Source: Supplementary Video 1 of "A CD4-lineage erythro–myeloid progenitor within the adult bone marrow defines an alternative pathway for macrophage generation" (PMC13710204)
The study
The authors ask which precursor cells give rise to macrophages in adult mice, with a focus on perivascular macrophages, which sit next to blood vessels. They use DPE-GFP mice, in which regulatory elements of the Cd4 gene drive GFP.

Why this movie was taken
It is part of the basic description of these cells in normal tissue. It shows the mammary fat pad of a living, anaesthetised DPE-GFP:Rag1−/− mouse without a tumour, filmed by intravital multiphoton microscopy. Green is GFP; in this strain it marks perivascular macrophages and also plasmacytoid dendritic cells, while the Rag1 mutation removes T cells. Red is most likely Evans Blue bound to albumin, injected to show blood vessels (the colour is not stated for this movie). The large panel is the x-y view; the narrow strips at the top and left appear to be side views in depth (z). The printed clock runs from 0 to 30 min over 61 frames, about 30 s apart. Scale bars 36 µm in x, 9 µm in z.

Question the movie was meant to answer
How do the GFP-positive cells behave over time in undisturbed tissue, in their position and in their shape?

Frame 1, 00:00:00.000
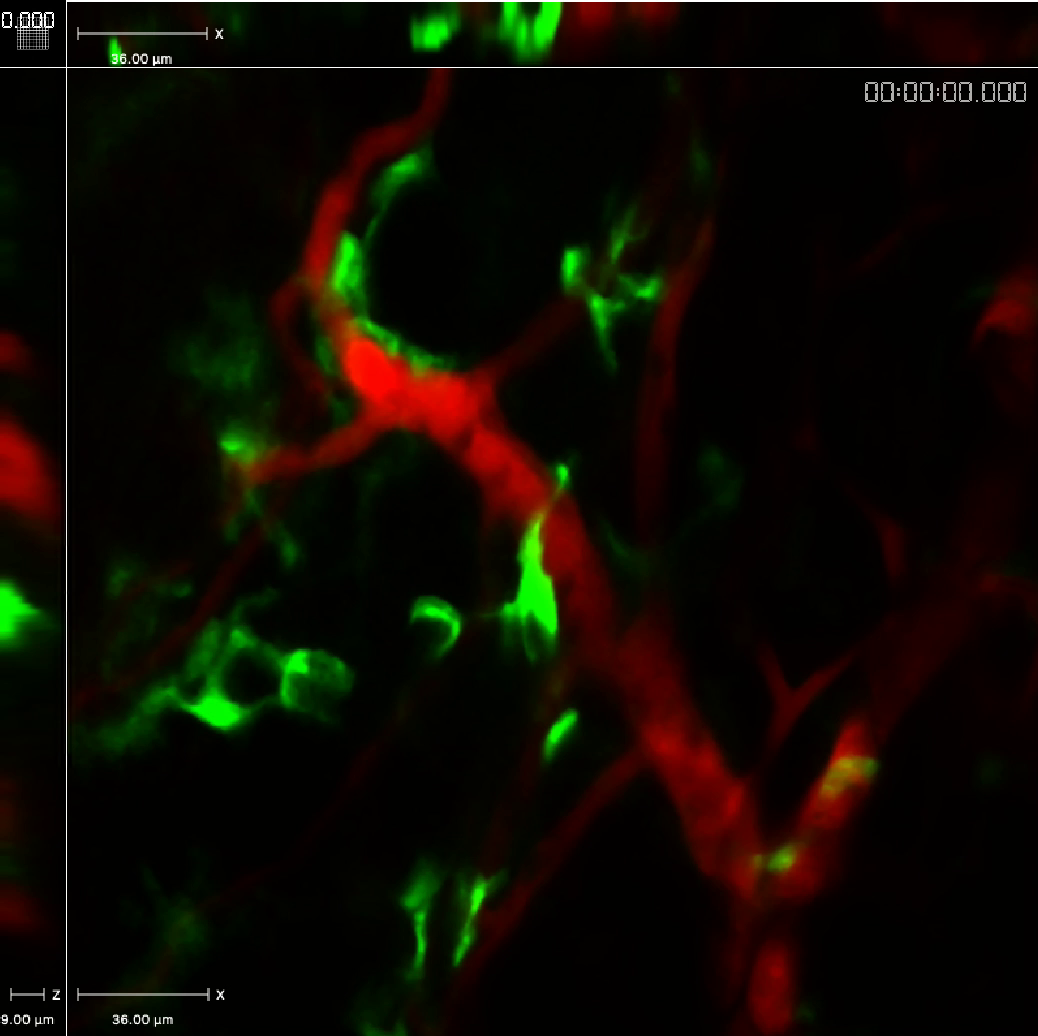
The mammary fat pad is a living vascular bed threaded between fat cells, and perivascular macrophages are stationed on the outside of its vessels. In mouse skin, the macrophages marked by this reporter help guide neutrophils out of vessels during infection, and most are not the perivascular cells that capture tracer directly from the blood (PMC4961461). The Cd4-element GFP reporter marks them here, along with plasmacytoid dendritic cells; T cells are absent in this Rag1-deficient mouse. The movie asks whether these cells patrol, or hold their place while reshaping themselves, when no tumour or injury calls them.

At the start the vessels are filled with the tracer, presumably albumin-bound, and it stays largely within their walls, so no gross leak is evident. A trunk about 15–17 µm wide, probably a venule, gives off capillary-sized branches. Many GFP-positive cells lie flattened along these walls. One chain follows the curve between the upper vessel and a dark, rounded space some 30 µm across, probably an unlabelled adipocyte. Beside the trunk, a bright cell about 35–40 µm long extends a thin, knob-tipped process along the wall and finer projections from its other end. This branched form suits a macrophage; small compact profiles could be dendritic cells or macrophages cut by the optical plane. Motion cannot yet be judged.

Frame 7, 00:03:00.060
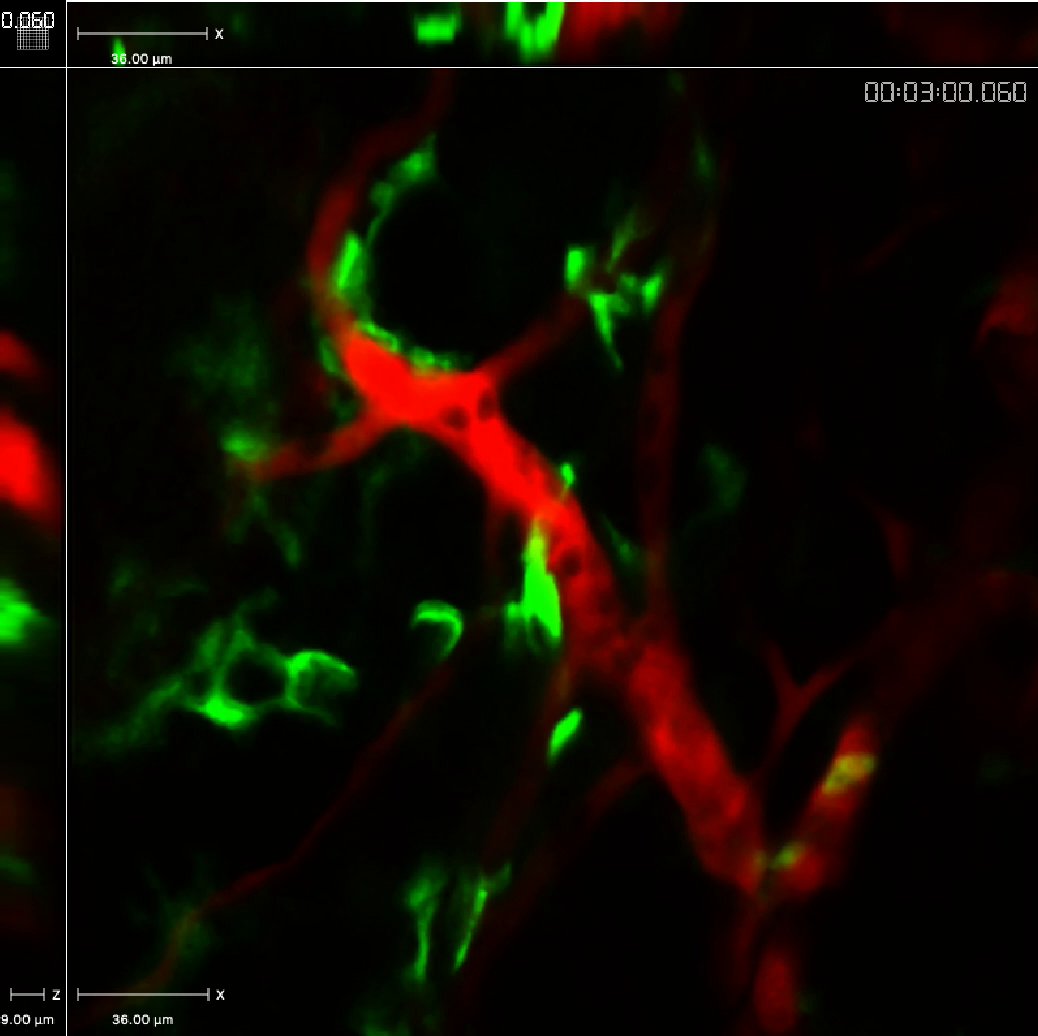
The perivascular macrophages hold their stations over these three minutes: the chain around the adipocyte-like space, the ring-shaped group and the large cell on the trunk all keep their places, apart from a shared shift of about a micron that is tissue drift. Their shapes barely change. The link between the large cell's body and its knobbed tip looks fainter, but a slight focus change could do that. The GFP-positive profiles overlying the lower vessel branches also stay put, so they are not cells carried freely in the blood.

The blood side is more active. Plasma tracer in the upper trunk falls by almost half at 0:30 and is back by 1:00 while GFP does not change, so the mix of plasma and cells in the blood is varying rather than the focus. Rounded bodies about 6–7 µm across then exclude the tracer inside the trunk, and one beside the large macrophage stays within a couple of microns from 1:30 to 3:00. Freely flowing red cells would blur at this frame rate, so this is probably a leukocyte held at the wall, which supports a venule; a red cell in nearly still blood is also about this size. Lacking T and B cells, this mouse could supply neutrophils, monocytes or NK cells. None is seen crossing the wall, and there is no obvious leakage.

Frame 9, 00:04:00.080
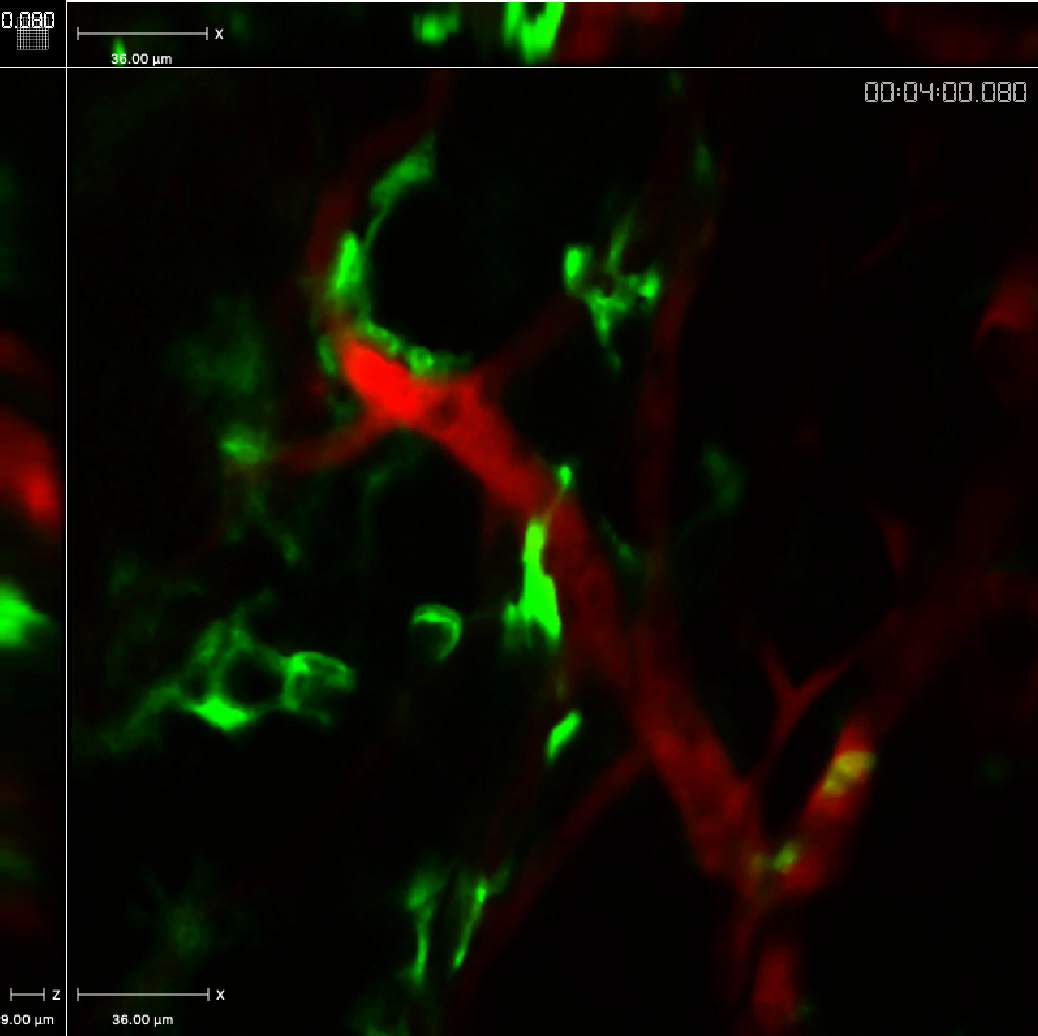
The perivascular macrophages stay at their posts for another minute, with no body moving along or off a vessel and no clear reshaping. The large macrophage on the trunk again shows a continuous thread to its knobbed tip, so its faintness in the last note was not retraction. It probably reflected focus, or masking by the bright vessel.

The blood compartment is what changes. Tracer weakens along the trunk from the upper branch point downward and nearly vanishes from a thin capillary below, while the segment just above the branch point stays bright and GFP is steady. A more cell-packed, plasma-poor column of blood explains this best, since blood cells exclude the tracer; a general focal shift would have dimmed the neighbouring segment and the macrophages too. The surrounding tissue does not brighten, arguing against leakage.

Two tracer-excluding bodies at the upper branch point hold position until 3:30. One is lost by 4:00, while a body about 3 µm from the other's place is still distinct. The one beside the large macrophage also stays until 3:30, then can no longer be made out in the dim plasma. Even slow rolling would carry a leukocyte much farther, so these are more likely adherent or slowly crawling cells, or blood cells in nearly stalled flow.

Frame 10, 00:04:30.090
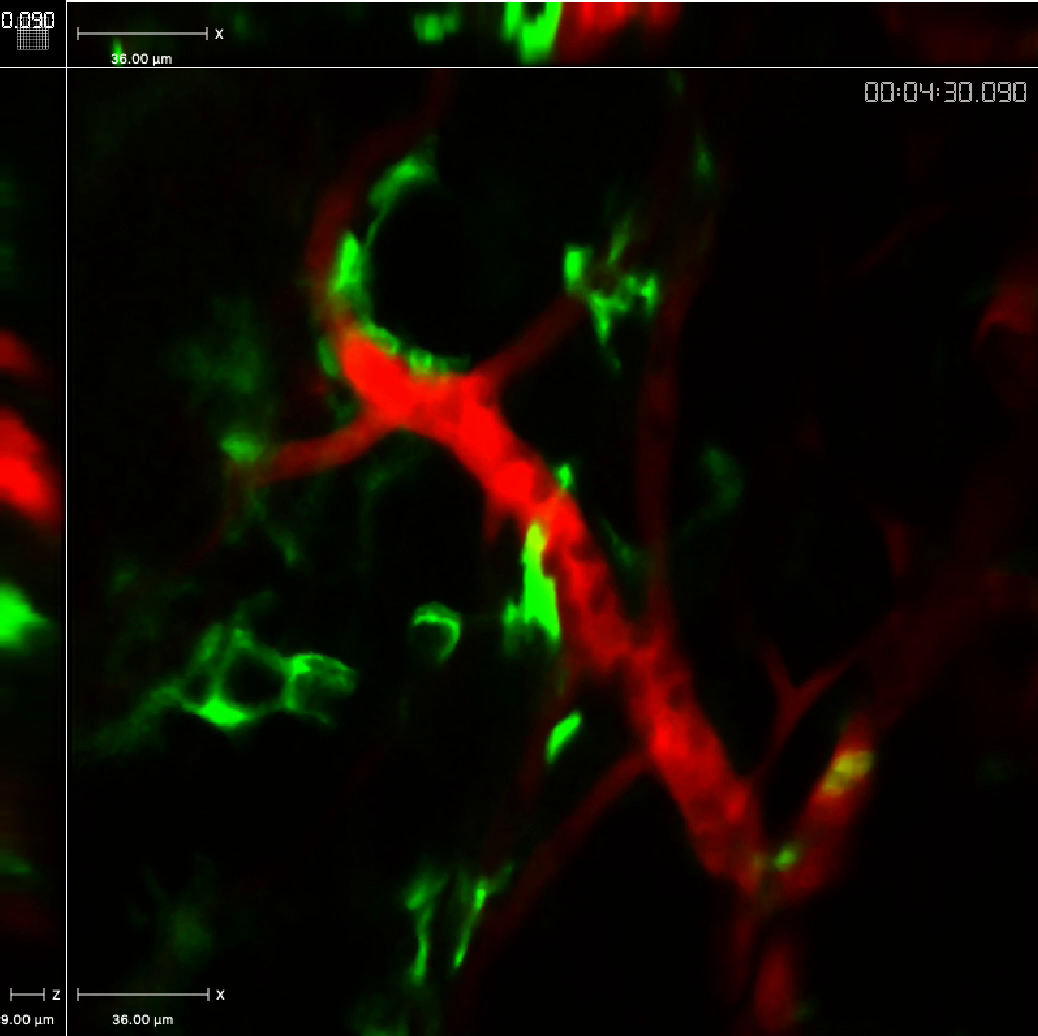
The trunk refills with tracer-rich plasma within 30 s, while the perivascular macrophages beside it neither move nor clearly change shape. Tracer rises along most of the trunk and into both upper side branches, but the lower-right branch stays about as dim and GFP is steady. A focal shift, which I left open last time, is therefore less likely than a change in the mix of plasma and cells in the blood.

The refilled column is uneven: plasma-bright stretches alternate with notches and rounded gaps a few microns across, especially downstream of the large macrophage. These are probably blood cells, singly or clumped, in slow or intermittent flow. The dark body at the upper branch point is no longer distinct, which weakens the case for firm adhesion there.

The thread to the macrophage's knob is again hard to see where the trunk brightens, while body and knob stay put, supporting masking over retraction. Tracer remains within the vessels, with no visible leak.

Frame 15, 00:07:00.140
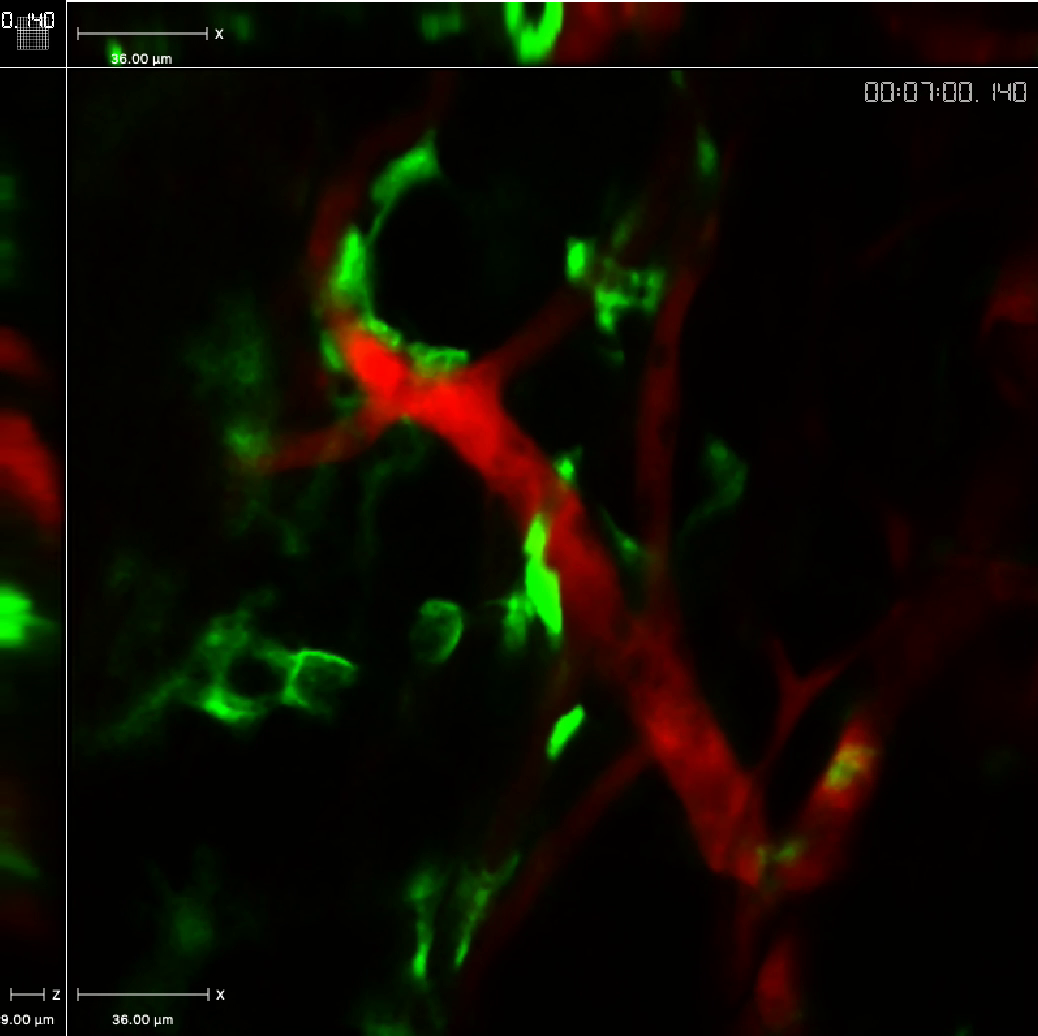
The perivascular macrophages keep their positions through another two and a half minutes. Their outlines hardly alter until the last 30 s, when many unconnected cells change appearance together. A hook-shaped cell becomes a closed ring about 12 by 17 µm, the chain around the adipocyte-like space brightens, and the cluster beside the upper branch looks different. The whole field jumps by nearly two microns at the same moment, so a tissue movement that changed the imaged depth explains this better than coordinated reshaping. The ring is therefore probably another slice through a cell that is hollow or wrapped around something unlabelled, perhaps a lipid-filled body. Slow reshaping of single cells cannot be excluded.

In the blood, plasma tracer falls to less than half in the mid-trunk between 4:30 and 7:00, so the column is becoming richer in cells. Sharply rounded tracer-excluding bodies lie in the trunk next to the large macrophage and its knob at 6:00. One is still at the same place, though fainter, at 6:30 and has lost its outline by 7:00, so it paused for at least part of a minute. A brief hold at the wall or nearly stalled flow would fit. Tracer stays within the vessels.

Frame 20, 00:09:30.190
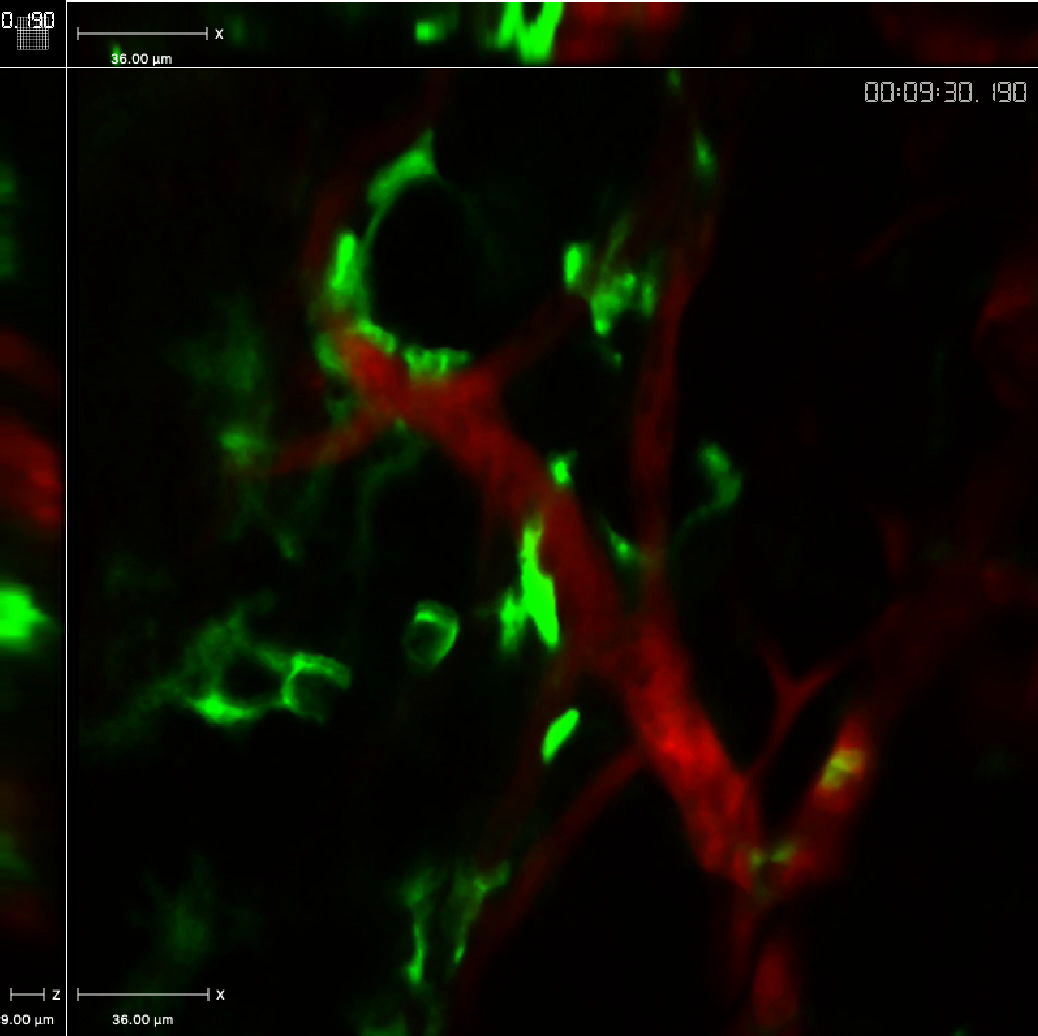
The perivascular macrophages stay anchored while the blood beside them changes repeatedly. They share a drift of about 2 µm, but none leaves its vessel. The isolated ring gains a thick cap and the neighbouring box-like profile opens into a curve; with several other cells altering slightly, depth change remains likelier than active reshaping.

Tracer in the upper trunk drops at 8 min, recovers within 30 s, then drops again by 9.5 min, while GFP is unaffected and the trunk below its junction with the right-hand branch stays brighter. A branch joining there may deliver plasma-rich blood, as converging flow in a venule would, although the right-hand branch itself looks dim in this plane. Between the dips, a row of rounded tracer-excluding bodies stands out beside the large macrophage, then disappears, consistent with blood cells passing in intermittent flow. Tracer does not spread into the tissue.

The large macrophage's thread to its knob is continuous at 7:30 and 8:00 and becomes a blurred bridge by 9:30, when the trunk is dim. Masking cannot explain that last change; the thread has probably moved slightly out of focus, although retraction is possible.

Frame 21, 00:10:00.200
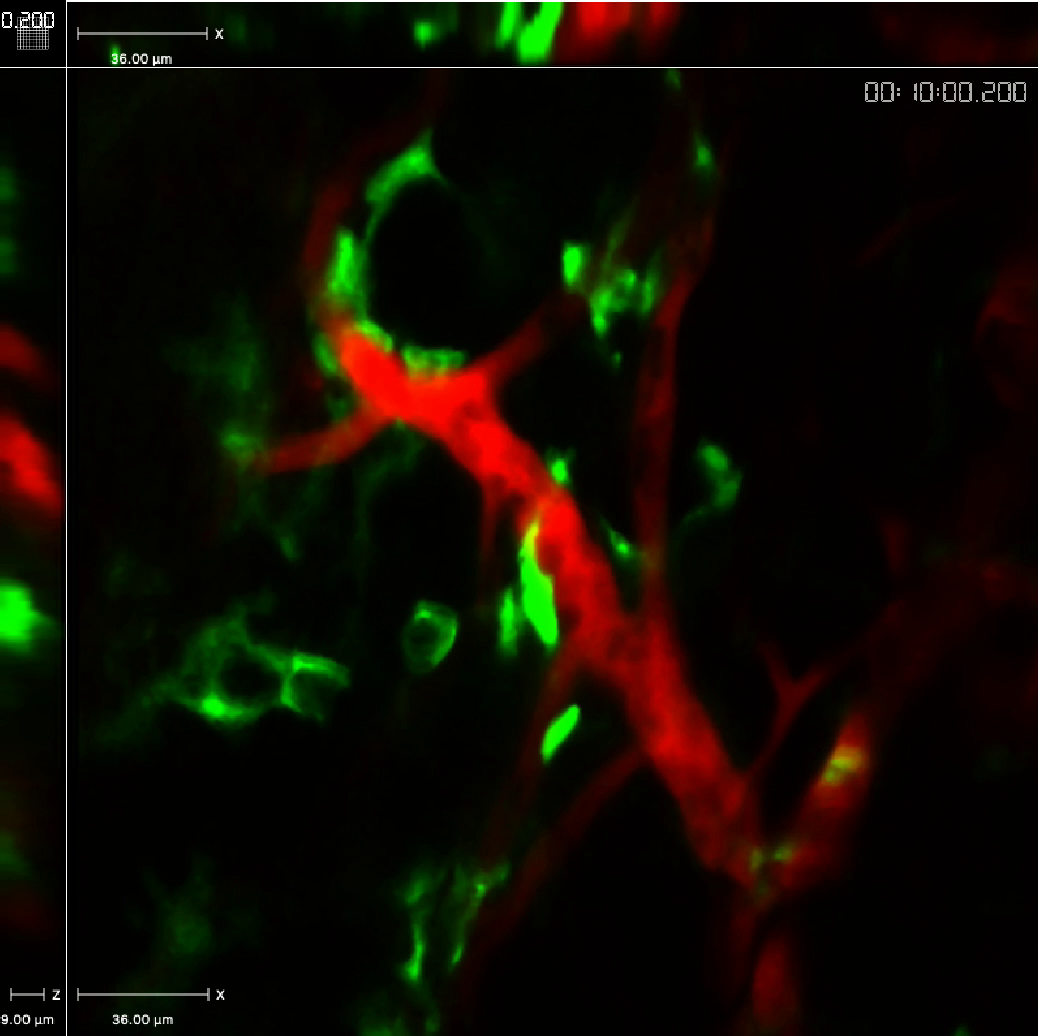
Plasma-rich blood refills the upper trunk within 30 s, while the perivascular macrophages along it stay in place. The tracer is now strongest around the upper branch point, rises in both side branches there and fades gradually downstream. The right-hand branch and the trunk below their junction change much less. This supports two separate streams converging on that junction, with the upper one varying in its mix of plasma and cells, although flow direction cannot be read directly at 30 s sampling.

Rounded tracer-excluding bodies about 5 µm across reappear below the branch point and against the wall beside the large macrophage. They are probably blood cells in slow or intermittent flow; one frame cannot show adhesion.

The large macrophage's upper end now overlaps the tracer, probably because the brighter lumen lies against it, so this is not evidence of uptake. The ring's cap thins and the neighbouring small profile narrows, within the range of earlier depth-related changes. No tracer spreads into the tissue.

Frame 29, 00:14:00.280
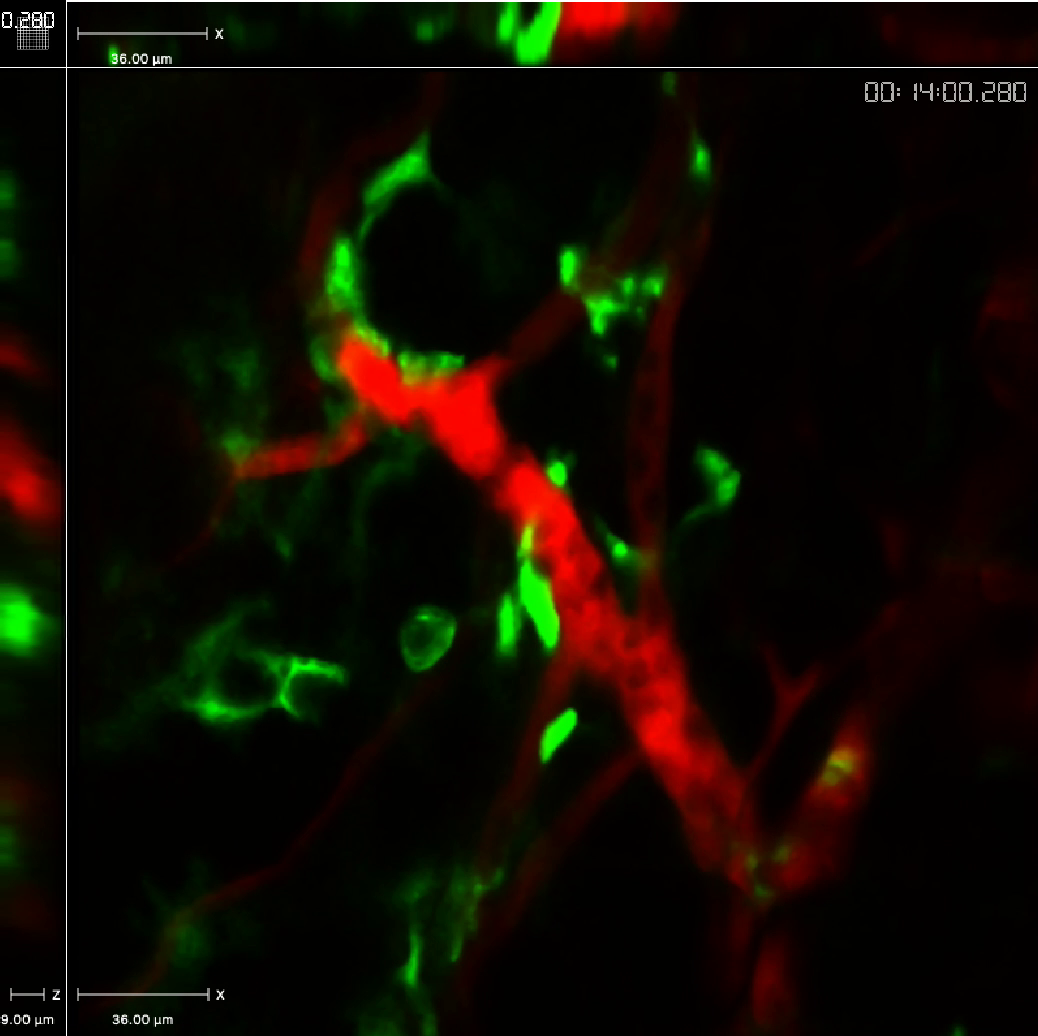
The perivascular macrophages keep their places for four more minutes while their optical slice slowly changes and plasma is redistributed among the vessels. The lower end of the large macrophage separates into two parallel profiles, while across the trunk a small crescent-shaped cell and a curled cell, joined by a faint thread, brighten without moving. The depth views show the large macrophage sliding by roughly half a micron as a V-shaped whole, so the two profiles are limbs of one cell and not a division or new branch. The ring's fainter, more filled face fits the same drift.

Tracer in the trunk below the junction rises by about 11:30 to 12:00 while the right-hand branch dims, so the upper stream probably supplies more of that plasma now. The lower trunk then becomes mottled by 13:30 with small tracer-excluding gaps, probably blood cells. From 13:00 a dark body also fills the notch between the large macrophage's upper process and its body, indenting the plasma.

A thin capillary running away from the trunk, past the ring, emerges faintly around 12:00 and is clear by 13:30. It probably refilled with plasma, as intermittently perfused capillaries do. A short side branch near the large macrophage fades over the same period, however, so depth drift could contribute. No tracer spreads into the tissue.

